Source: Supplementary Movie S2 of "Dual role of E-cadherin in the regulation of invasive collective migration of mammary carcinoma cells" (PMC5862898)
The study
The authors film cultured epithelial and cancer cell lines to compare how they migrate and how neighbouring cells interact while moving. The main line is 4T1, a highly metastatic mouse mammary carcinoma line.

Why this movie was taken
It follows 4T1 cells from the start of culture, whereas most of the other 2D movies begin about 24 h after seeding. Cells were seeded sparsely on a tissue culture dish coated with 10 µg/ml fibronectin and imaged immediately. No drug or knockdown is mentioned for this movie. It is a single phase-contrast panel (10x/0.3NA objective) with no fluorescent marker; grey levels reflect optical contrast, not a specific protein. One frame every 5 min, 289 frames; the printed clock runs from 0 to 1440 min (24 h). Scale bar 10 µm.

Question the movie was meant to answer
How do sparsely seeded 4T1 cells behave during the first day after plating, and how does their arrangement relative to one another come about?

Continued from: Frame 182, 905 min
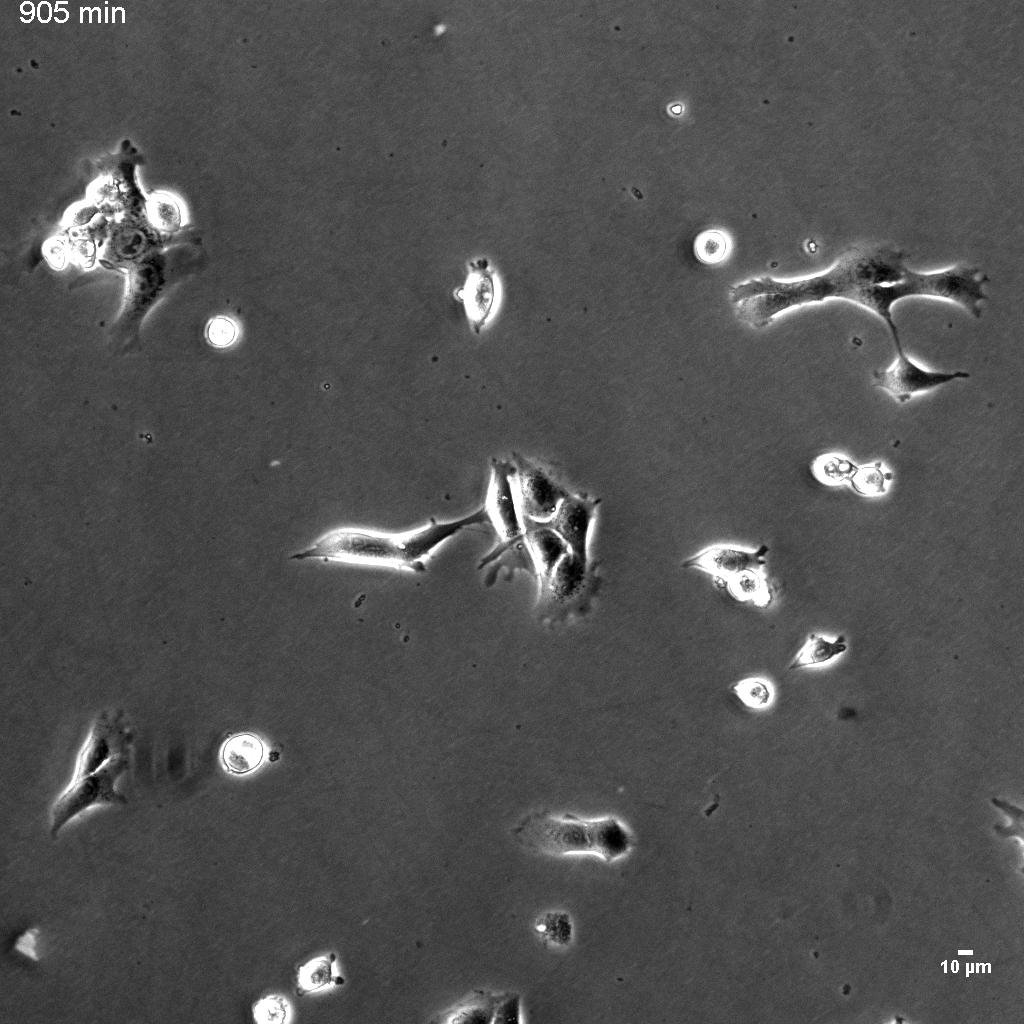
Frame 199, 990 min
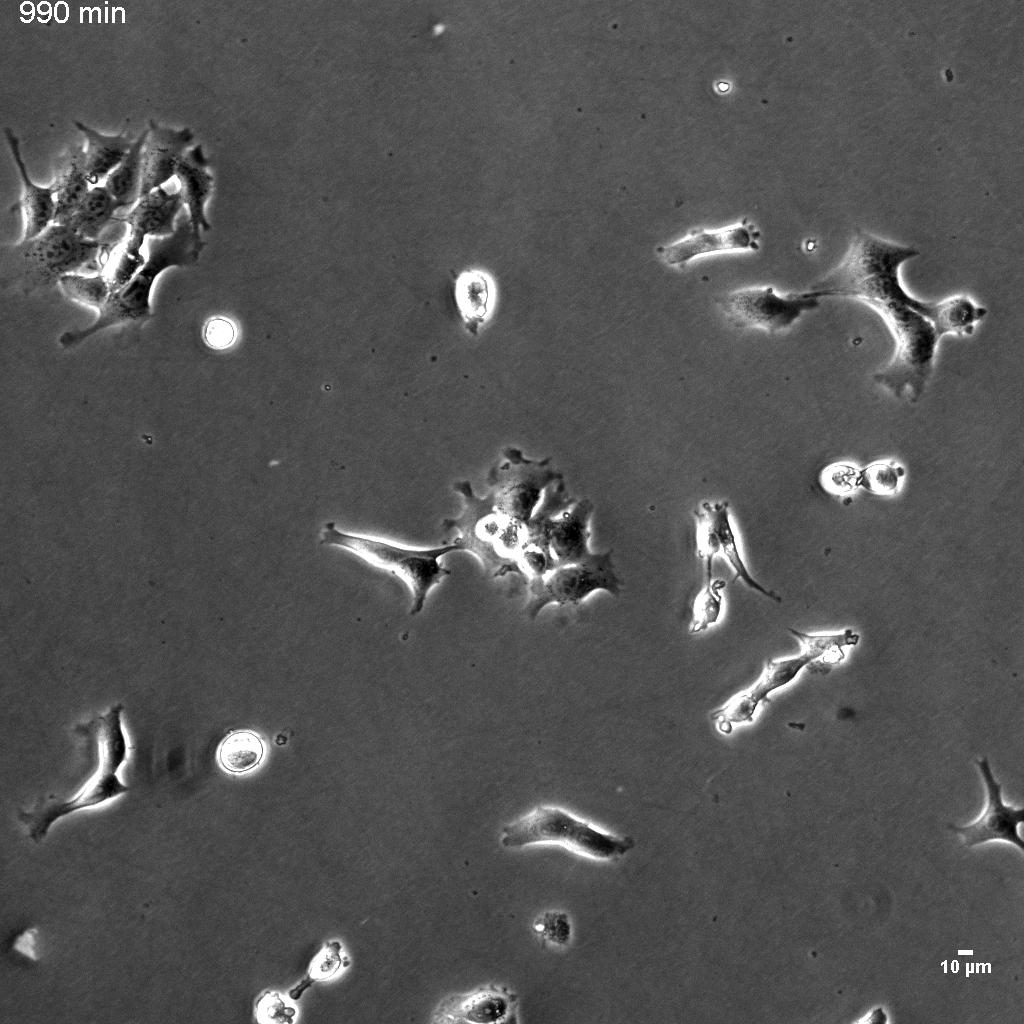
The cells keep changing partners, and a member now passes directly from one group to another. The two cells of the right-hand cluster round up by 910–915 min and become three bodies by 930 min and about four by 940 min, probably by division. They string out by 950 min, and the end cell, which carries a small refractile body, touches the separated pair at 955–960 min, itself reunited by about 930 min. By 975 min this cell has left with them, first trailing a thread, suggesting that its new adhesions and traction outlasted its old contact.

Division and respreading enlarge the other groups too. A cell in the central ring rounds by 915 min and a neighbour rounds beside it by 930 min. The first becomes two bodies at 935–940 min and the second probably divides by 965–970 min, so a cluster of bright daughters sits among the flattening cells. The large sheet's bright cells spread into a many-celled patch, consistent with new daughters restoring matrix adhesion.

The right-hand chain draws in its tethered member by 950 min, then stretches another cell onto a thin strand. The single beside it, round since about 900 min, cleaves into two lobes at 940 min, and the presumed daughters respread as one elongated outline.

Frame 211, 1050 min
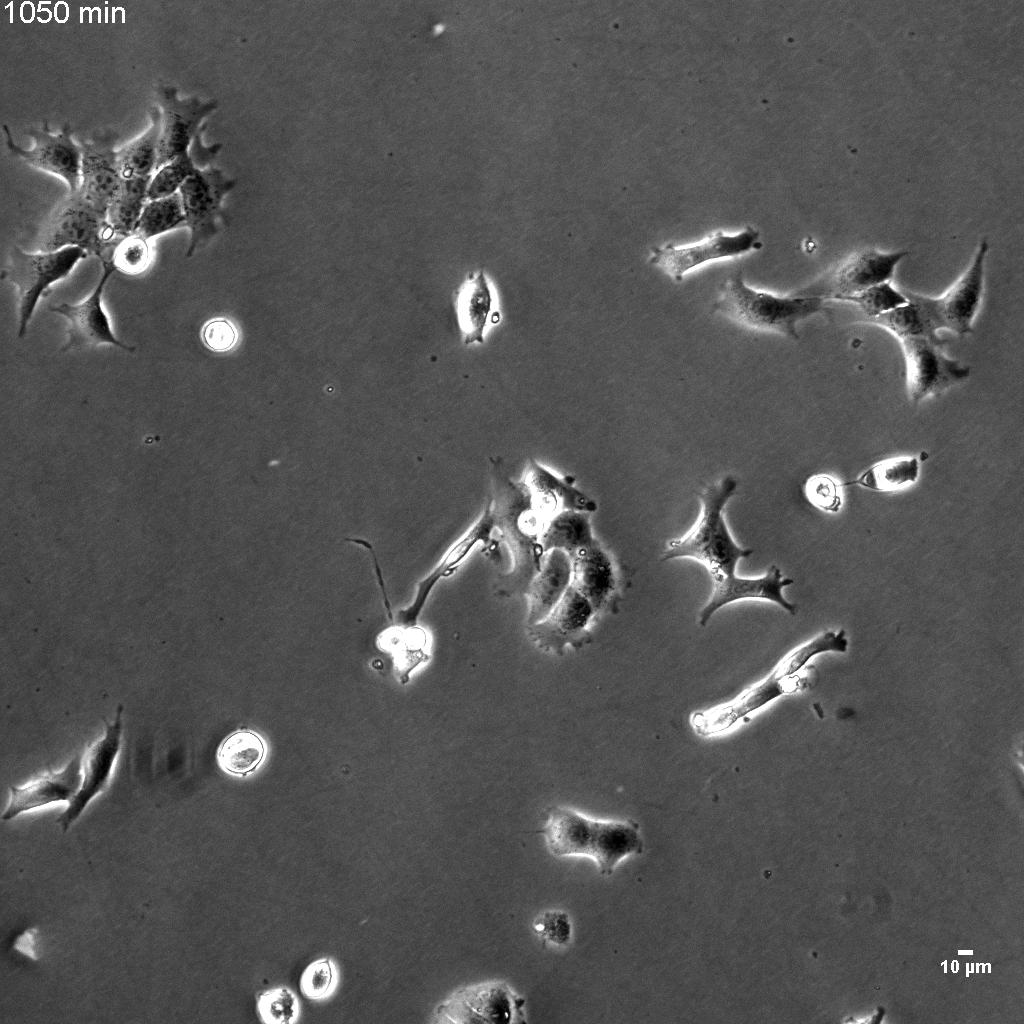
The central group keeps growing from within, as its cells divide without leaving their neighbours. A ring cell rounds by 1010 min, stays joined to the flattened cells and becomes two lobes by 1040 min, about the time expected for mitosis. The earlier bright daughters have probably respread: flattened cells now occupy their side of the ring, and one stretches along the narrow link to the trailing cell by 1030 min. That trailing cell then rounds and shows bright lobes at 1050 min, probably dividing too. A long fibre marks its former reach, consistent with mitotic loss of matrix adhesion while a cell-cell link persists.

A cell at the large sheet's edge has also rounded, probably for mitosis, while two neighbours stretch outward, one holding on by a thin process. The right-hand chain draws its tethered member in on a broader contact, and its small end cell spreads into a spindle. The trio beside the ring flattens into one branched group, whereas the bright pair above it parts to a strand, so cohesion still varies between groups.

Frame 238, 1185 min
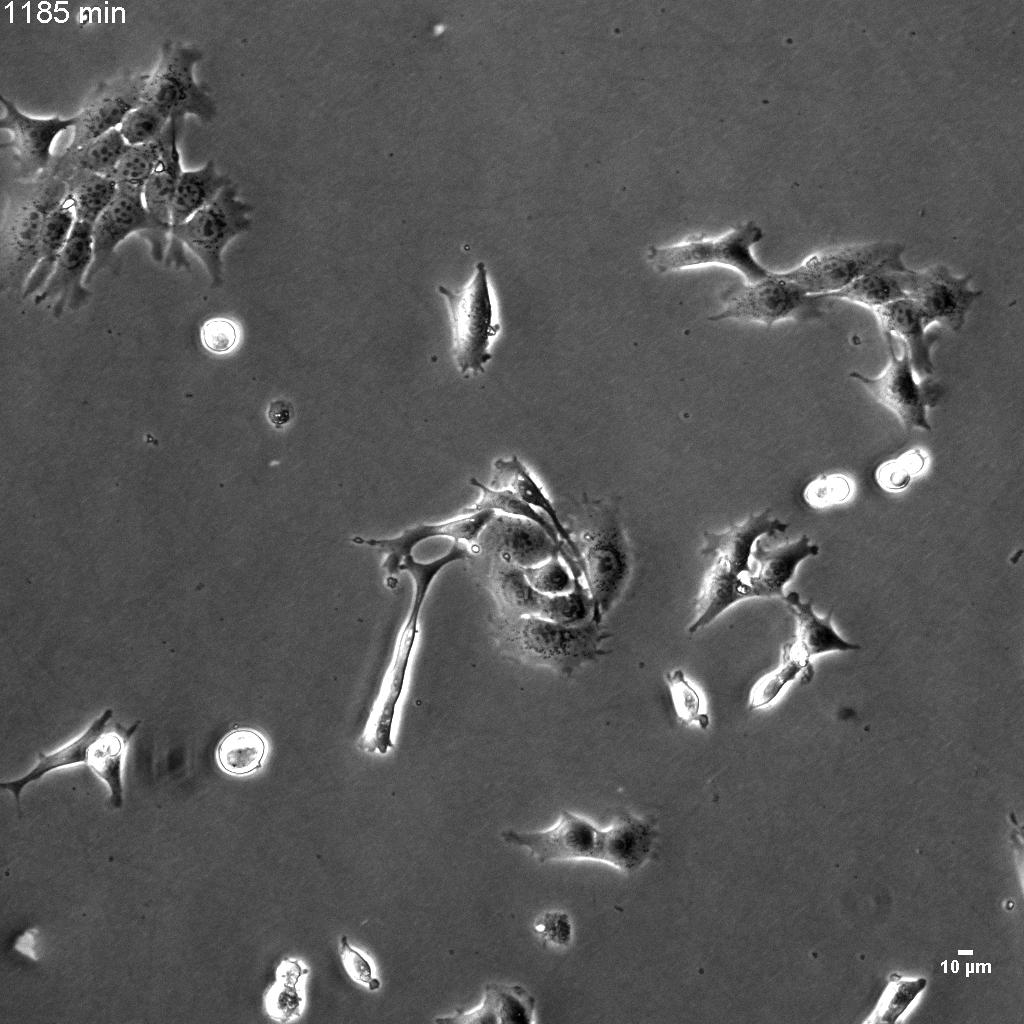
Cells still attached to a group now pull hard without necessarily leaving. The central group's trailing cell loses its lobes by 1070 min and stretches into a long spindle pointing away by 1095 min, yet keeps its narrow link. No second daughter can be distinguished, so the division I inferred is unconfirmed. The ring flattens into broad, closely apposed cells with thin spindles across its edge; its last bright cell has spread by 1185 min.

The trio beside it is drawn out to a long strand at 1120 min but is compact again by 1140 min, consistent with tethered recoil driven by actomyosin. It then gains a partner from the pair below, which had parted, rejoined and parted again.

The two bright cells below the right-hand chain both become two-lobed by 1160 min, probably dividing nearly together, as sisters might. The chain takes in the neighbouring elongated outline, probably the daughters born at 940 min, by about 1130 min. The large sheet's rounded edge cell elongates at 1055 min, cleaves into two bodies at 1060 min and respreads between its neighbours by 1080 min, and the sheet draws its outstretched members into closer packing.

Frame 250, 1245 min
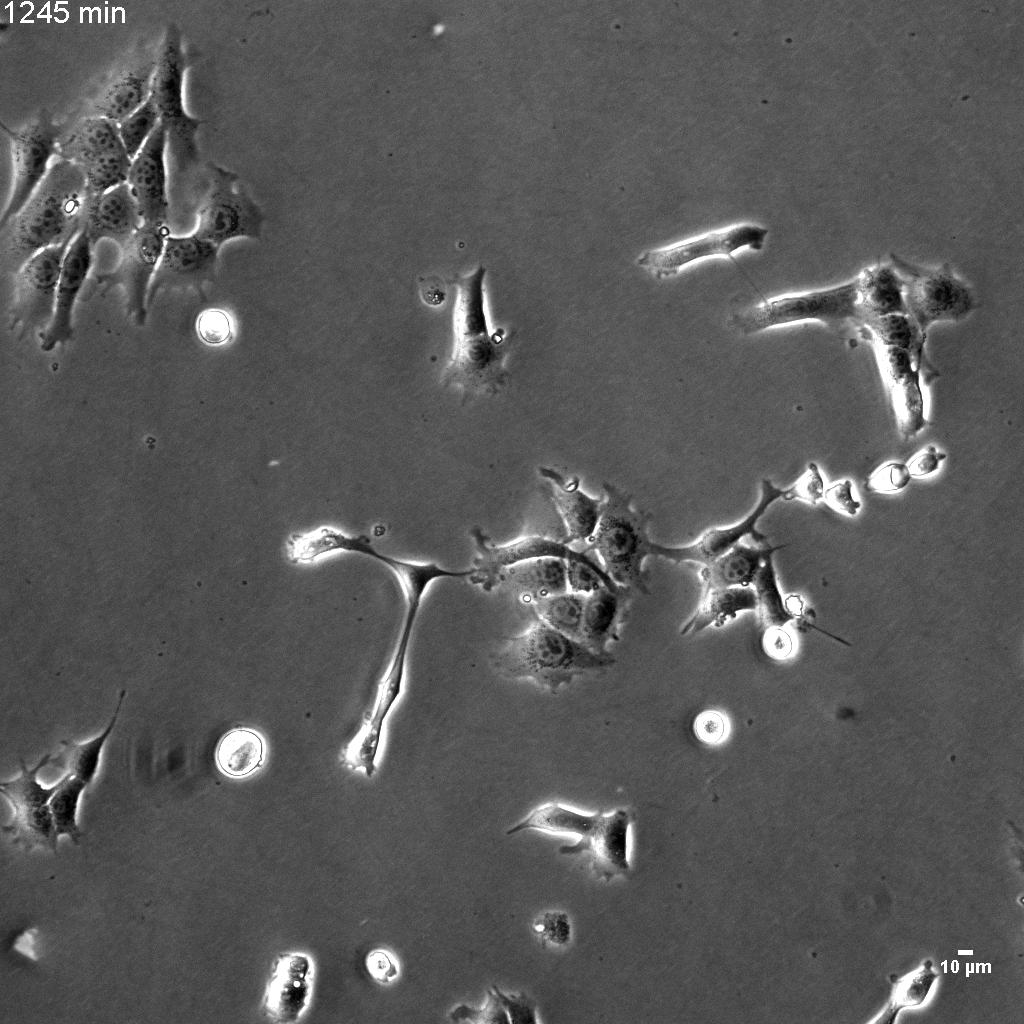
The groups are now joining into a larger network, because one cell bridges them before the rest catch up. The upper cell of the trio beside the central ring extends a process at each end from about 1215 min. By 1245 min one tip touches the ring and the other reaches the nearest pair of bright daughters, so protrusion rather than whole-group movement closes these gaps. Both bright pairs loosen and put out small protrusions, supporting division and respreading. On the ring's far side, two cells pull out in different directions from a shared junction that keeps only a narrow link to the ring.

Elsewhere traction breaks a link: the elongated outline that had joined the right-hand chain, probably the daughters born at 940 min, pulls away by 1230–1235 min, leaving only a fine thread at 1245 min, while the others gather closer. The cell at the trio's lower end rounds by 1240–1245 min but stays attached, with a stiff-looking fibre left nearby; a single below it also rounds, both probably entering mitosis. The upper single, whose furrow had regressed, has now flattened, and its body shows two nuclear regions with a line between them. It is therefore either a binucleate cell or two daughters that never came apart.

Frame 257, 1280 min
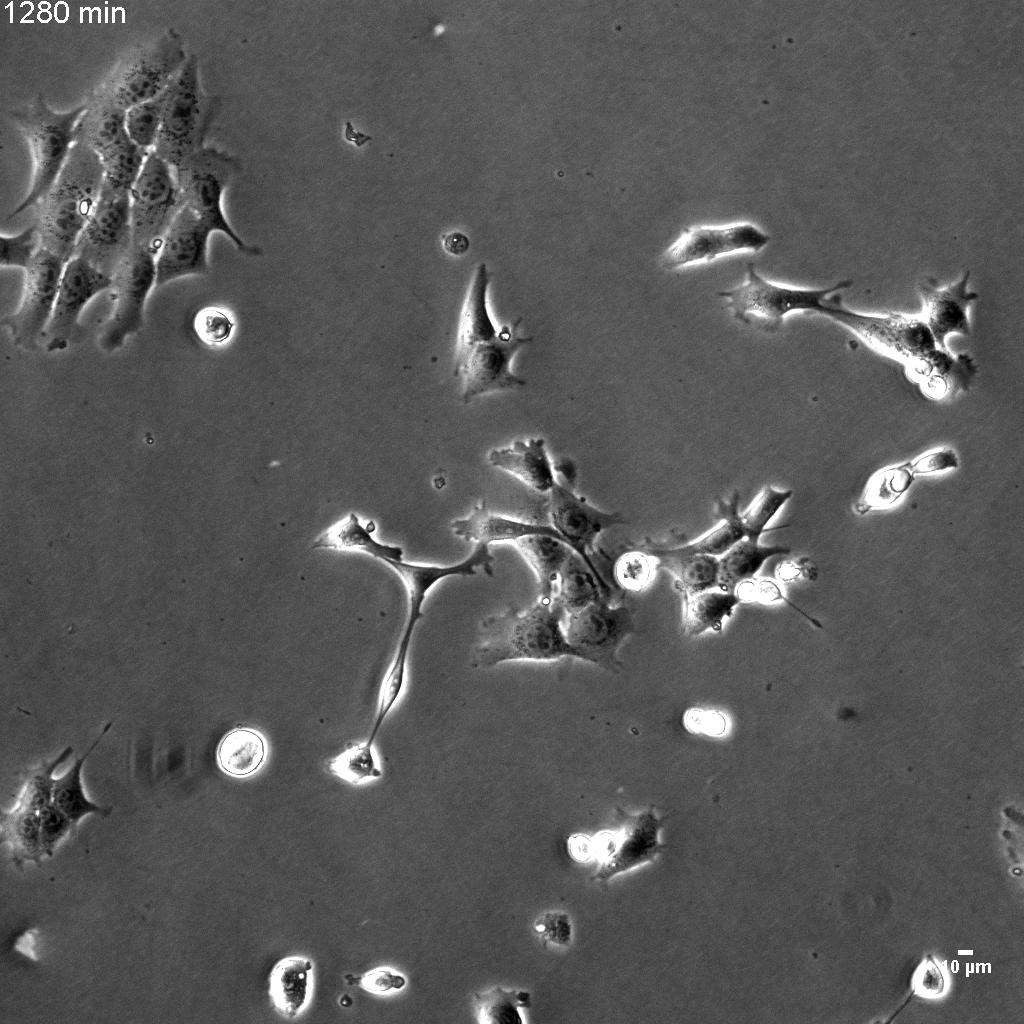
Birth no longer decides membership: two probable sisters are pulled into different groups. The nearer of the bright daughters that the bridging cell touched fuses outlines with its tip by about 1250–1255 min. A thread then stretches between the sisters, thins at 1260–1270 min and is gone by 1275 min. One stays on the branched trio while the other is pressed against the second bright pair, suggesting that new adhesions and opposing traction outlasted the old link.

The bridge to the ring survives in a different form. The ring's edge cell retracts from about 1270 min and is round by 1275 min, probably entering mitosis, yet still touches the trio.

Cleavage now supports two earlier predictions: the trio's lower cell has two lobes by 1260 min and the single below it by 1280 min. The right-hand chain's lower cell, rounded at 1250 min, also appears two-lobed, as does one of the pair further below, though that was quick enough to leave division uncertain. The chain's outer cell loses its thread to the escaper and now pulls away on a narrowing contact.

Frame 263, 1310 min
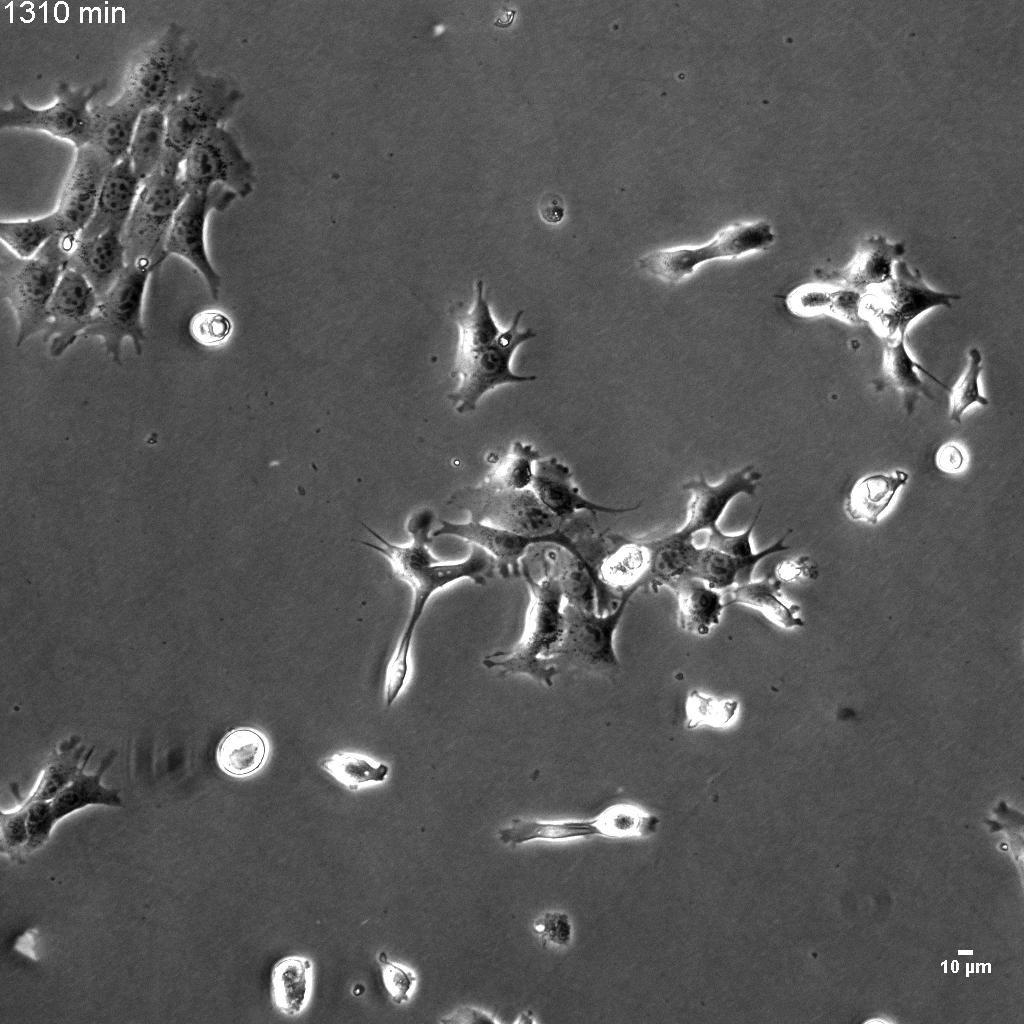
Division at the bridge now strengthens the link between the central ring and the branched trio. The ring's rounded edge cell becomes two bright lobes by 1295 min, confirming the predicted mitosis, and at 1310 min the presumed daughters still sit between the two groups, touching both. The trio's lower daughters respread as spindles inside their group, so division need not cost a cell its neighbours.

In the right-hand chain, contact outlasts the pull: the outer cell that seemed to be leaving retracts its front from about 1300 min and is drawn back into a compact group, probably by actomyosin contraction. The chain's lower two-lobed cell, meanwhile, respreads downward from 1295 min, and a spindle-shaped cell, probably one daughter, hangs only on a fine thread by 1310 min.

Other links fail. The pair below the chain parts by 1305 min, one cell quickly rounding. The ring's trailing strand loses its lowest cell while a spindle remains in place, so that long spindle had probably held two daughters, reviving the division inferred at 1050 min. A gap opens at the large sheet's edge as members stretch. The elongated outline beside the right-hand chain narrows to a waist between two bodies, favouring two daughters of the division at 940 min.

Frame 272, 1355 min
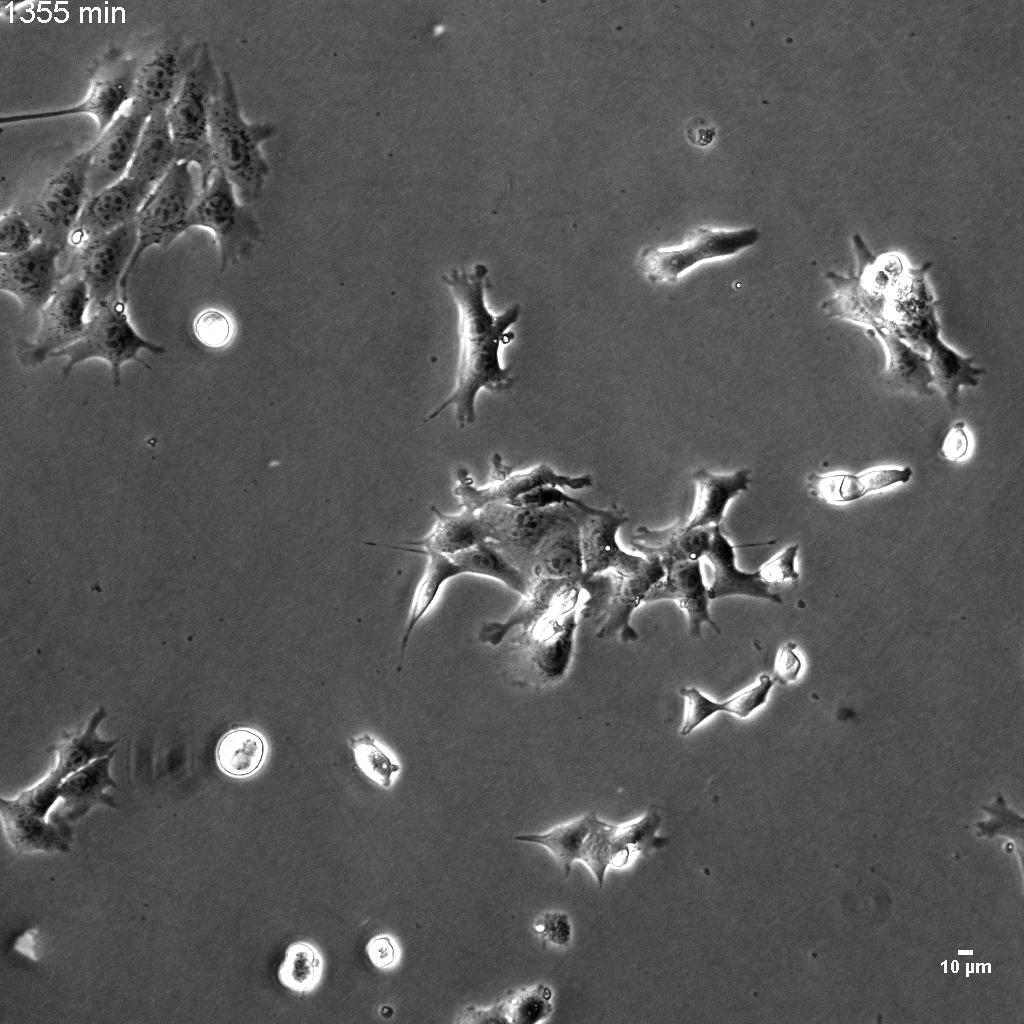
The cells now show in quick succession the two routes that build their groups. A member of the branched trio's lower edge pulls free by 1330–1335 min, crawls down to the neighbouring pair of probable sisters and touches them by 1350 min, making a chain of three. It shortens at 1355 min, so the contact may not last. The right-hand chain's outlying spindle cell, still on its fine thread at 1315 min, swings back into contact by about 1325 min, consistent with tethered recoil, and that group compacts before flattening.

Meanwhile, cells divide in place. A flattened ring cell rounds from 1320 min and becomes two bright lobes by 1340 min, still held by its neighbours. The long-linked pair below the ring shows the same pattern: one cell rounds, stays tethered by a strand and has two lobes by 1330–1340 min, while its partner stays close and all three are joined by 1355 min.

The bridging daughters respread, turning the ring-trio link into a continuous flattened bridge, and the ring's trailing cells draw closer, probably by actomyosin contraction.

